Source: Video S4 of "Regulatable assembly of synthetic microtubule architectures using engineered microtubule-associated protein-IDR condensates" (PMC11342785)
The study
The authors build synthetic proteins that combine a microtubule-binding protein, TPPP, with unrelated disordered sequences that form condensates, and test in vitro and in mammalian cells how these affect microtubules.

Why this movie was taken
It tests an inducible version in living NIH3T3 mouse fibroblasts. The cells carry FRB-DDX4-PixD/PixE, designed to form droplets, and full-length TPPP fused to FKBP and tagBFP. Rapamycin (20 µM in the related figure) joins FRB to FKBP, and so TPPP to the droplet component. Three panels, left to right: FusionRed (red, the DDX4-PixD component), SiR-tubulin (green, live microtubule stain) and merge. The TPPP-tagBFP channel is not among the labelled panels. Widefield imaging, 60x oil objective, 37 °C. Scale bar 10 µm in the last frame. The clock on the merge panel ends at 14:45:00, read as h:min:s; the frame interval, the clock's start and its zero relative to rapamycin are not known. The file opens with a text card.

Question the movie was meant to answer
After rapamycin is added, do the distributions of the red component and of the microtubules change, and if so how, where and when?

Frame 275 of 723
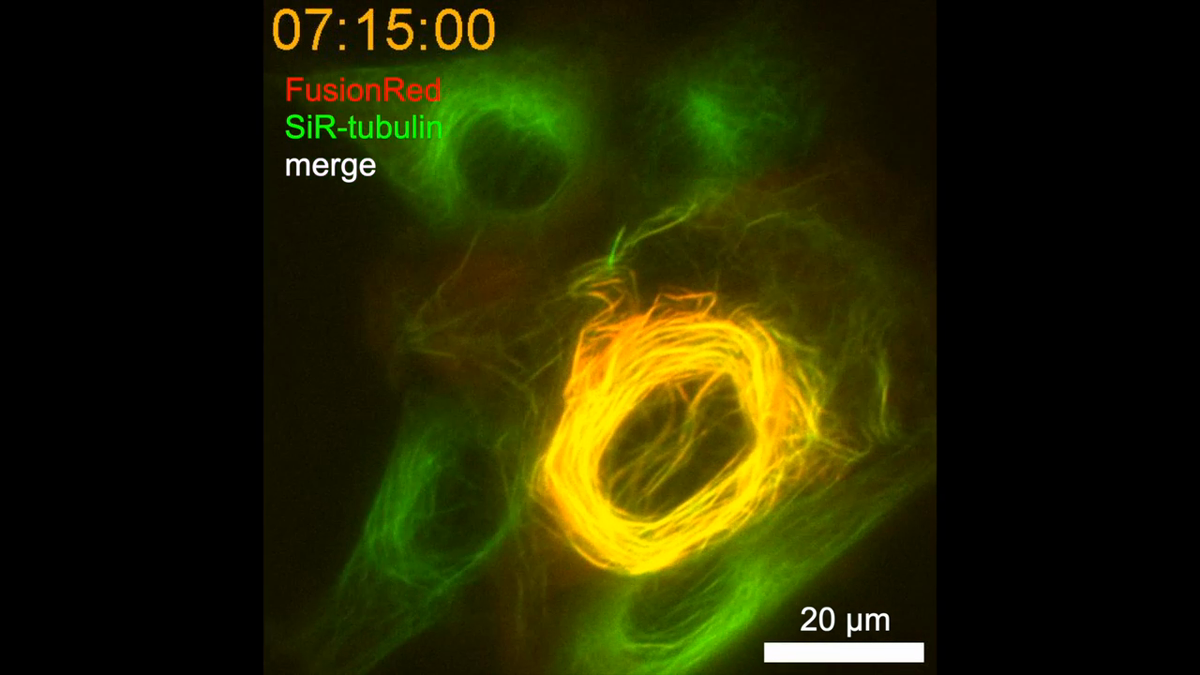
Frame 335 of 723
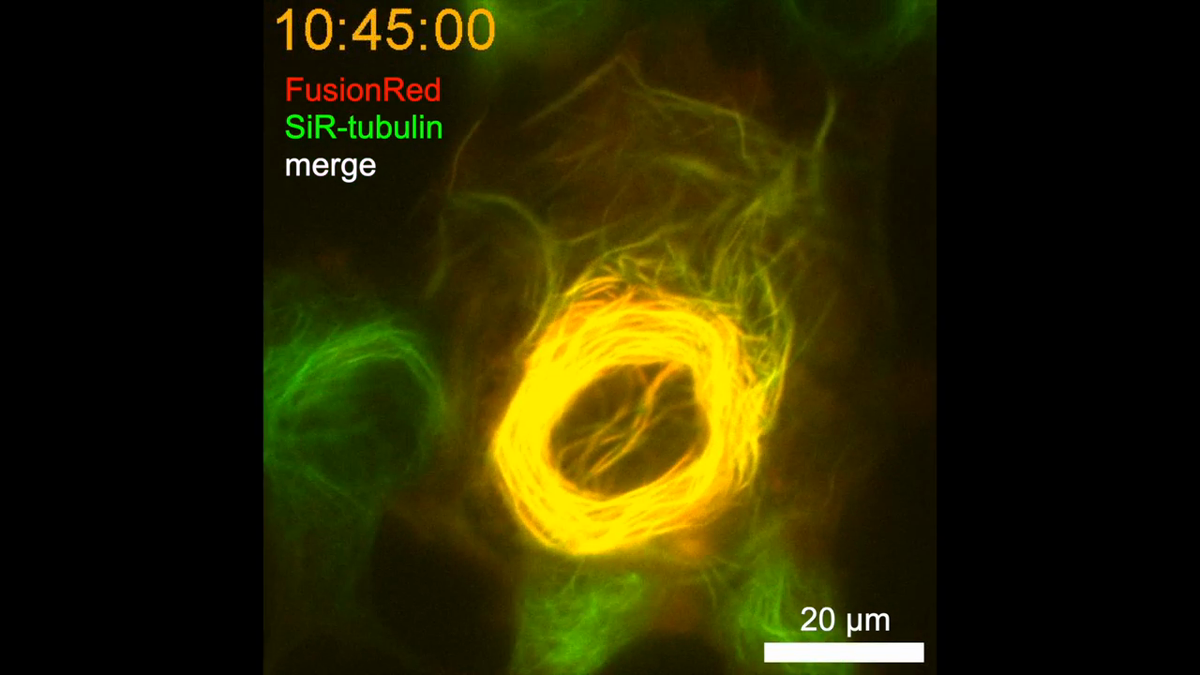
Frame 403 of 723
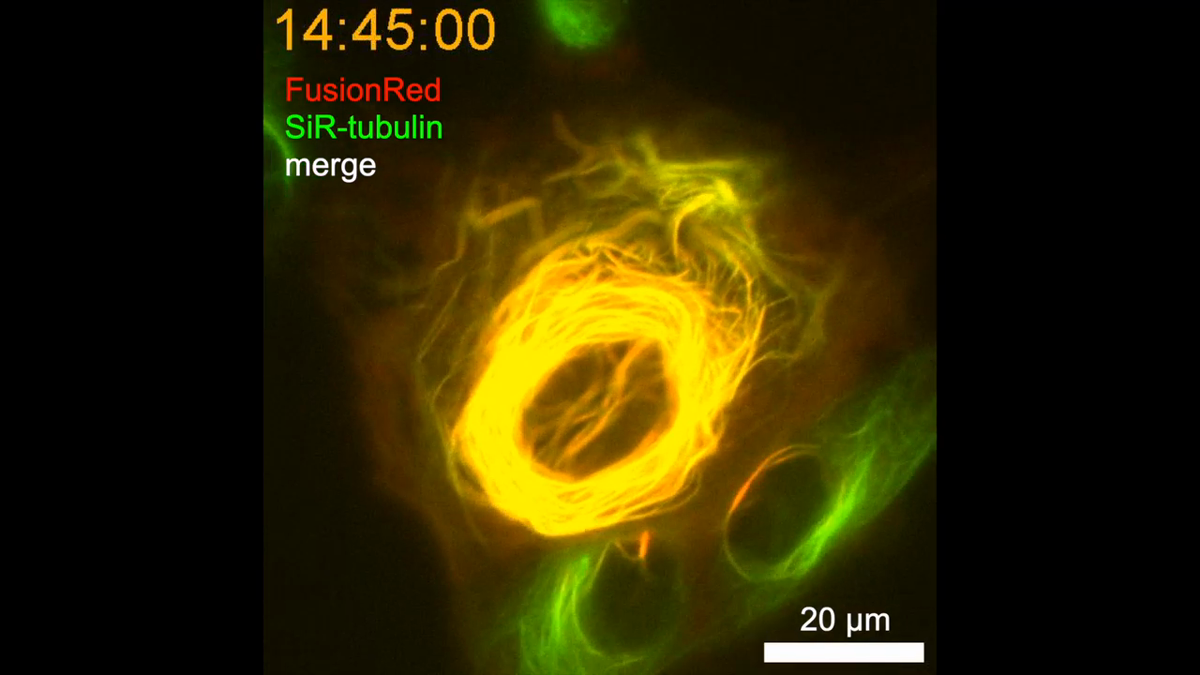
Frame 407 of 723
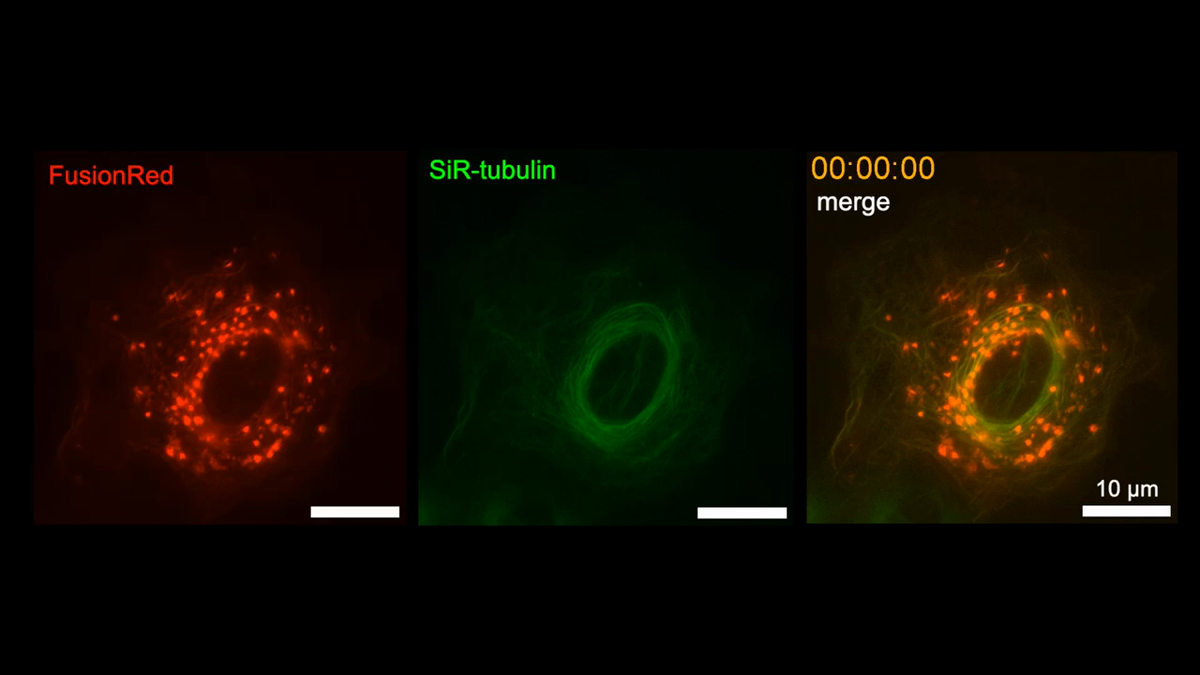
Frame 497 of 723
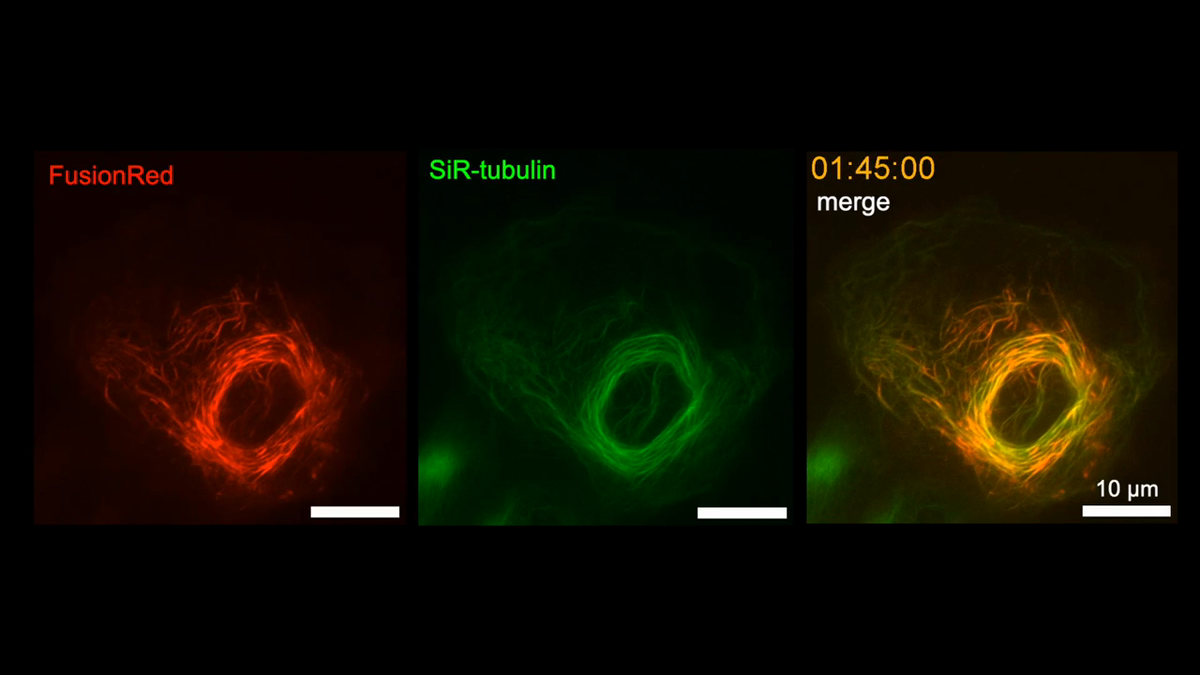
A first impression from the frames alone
Scaffold picks a few microtubules and leaves the tubulin-bright array bare. Seen: FusionRed concentrates on a thin arc and a short rod, while the much brighter SiR-tubulin array in the same cells has almost none. Coating therefore does not simply follow polymer amount. Inference: cooperative, all-or-none coating at low expression, preference for stable or modified microtubules, or inheritance of an older coated piece. Dense coating could also hinder SiR-tubulin binding.

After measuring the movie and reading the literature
Coated microtubule pieces likely inherited from division bridges
In two newly divided cells the synthetic protein sits densely on one thin arc or short rod and weakly on the brighter microtubules; the bridge joining the dividing cells was also densely coated, and in 1 of 4 daughters examined a coated bridge piece could be matched closely in time to a patch beside the nucleus.

What cannot be shown comes first. In this movie, neither coated piece can be followed back to the division bridge: the red bodies are faint or hidden at frames 359-375. Cause is untested.

The observation holds in both named neighbours (2 of 2). FusionRed, the condensate component, is dense on a perinuclear arc and a short rod, both also seen with SiR-tubulin. Local red-to-green slope at frame 403 is 2.70 and 2.52, against 0.55 and 0.73 in the arrays: roughly three- to eightfold across the measures, in clipped display units. 'Bare' is wrong: array red is weak but follows green, as thin coating or crosstalk would.

Earlier frames suggest the cells are sisters. One low-red cell rounds up, two appear, and two red bodies flank a greenish middle between them at 343-349. Later each cell holds one coated piece.

Movie S5, same circuit, shows the same two-armed bridge after a green, weakly coated cell divides. In one daughter, the arm points at the cell at 04:45; at 05:00 a branched red clump sits at that attachment point and then lies beside the nucleus. Coated bridges occur in 3 of 3 divisions examined. Coated patches occur in 4 of 4 daughters of the two low-expressing divisions. The close arm-to-clump sequence occurs in only 1 of 4, across a 15-minute step.

Several results count against inheritance as the only route. That same daughter had a faint red nuclear-edge arc before the clump. Another S5 cell gained a perinuclear coat before dividing. The paper's Fig 4F shows inner red coats in cells of unknown history. Its text says TPPP partly decorates perinuclear microtubules even before rapamycin. Direct preference for stable or dense microtubules is therefore the main rival and may also explain why bridges are coated. TPPP self-association on drug-resistant perinuclear bundles and a marker of stable perinuclear microtubules make it plausible; no stability marker was used here.

The source paper already says bundles pass to daughters (S5 title) and re-form at a separation site (Fig 4E). Figs 5 and 6 plot average bundling, not selectivity. What remains is narrow: the measured selectivity, the two-armed coat in low-expressing cells, and one daughter's sequence. Single searches on bridge inheritance and TPPP at midbodies found no match. Photoconverting one bridge arm, with tagged tubulin, would decide.

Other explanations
1. Direct preference for stable or dense perinuclear microtubules, with cooperative self-association when scaffold is scarce (about 27% as main cause; compatible with coated bridges). For: pre-clump arc in S5, pre-division coat in S5 first sequence, Fig 4F, text on TPPP at the nuclear periphery. Against as sole cause: timing after division and two-armed bridge. Untested: no modification marker.
2. Arc and rod belong to the ring cell, overlapping in projection (about 7%). For: fibres seem to run from the ring at 359-375. Against: arc follows the neighbour's nuclear outline and moves with it.
3. Coat hinders SiR-tubulin, inflating the ratio (about 3% as main cause; untested contributor). Against: red itself is higher than in the array, and the ring gains both colours.
4. Crosstalk, clipping, scaling (about 2%). May explain the weak array red, not the arc.
5. Red aggregate rather than microtubules (about 1% for the arc, higher for the rod, which is short and clipped but has a SiR counterpart).

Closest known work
NEAREST: PMC11342785 (source, opened). Same circuit; states inheritance by daughters (S5) and shows reformed bundles at a separation site (4E). What is left as new: the enrichment ratio, red arms flanking a green middle in low-expressing cells, and one daughter in which an arm is replaced by a perinuclear clump.
PMC4542545 (opened, passages): TPPP/p25 self-interaction on dense, drug-resistant perinuclear bundles; suggests cooperativity. No condensate or division history in the passages read.
PMC9998657 (opened, passages): StableMARK at low expression labels a mostly perinuclear stable subset; bundles at high expression. Different protein, no condensate.
PMC7160116 (opened, passages): links TPPP/p25 to mitotic delay; passages returned gave no TPPP bridge localisation.
PMC7994562 (abstract only): midbody remnants are inherited asymmetrically by one daughter; here both daughters end with a piece. PMC10908825 (abstract only): microtubule cut before the membrane cut at abscission. PMC13308056 (abstract only): condensates bundle microtubules by capillary forces.
One search each on bridge-microtubule inheritance and on TPPP at the midbody found no match; open literature only.

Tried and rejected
'Bare' array: rejected. Display rescaling, saturation or single-frame noise as cause of the arc: rejected. The slope of 1.08 for the right array at frame 371: not upheld when the box avoids the label (0.47-0.49). Ratio maps on the clipped ring: unusable. Rod and arc box maxima before the structures appear picked up ring edge and were ignored. Tracking red bodies across frames 359-375: failed. Sister in S5: leaves the frame, origin of its crescent unresolved. SiR exclusion by the coat: not testable. S2 not inspected; S6-S8 not measured.

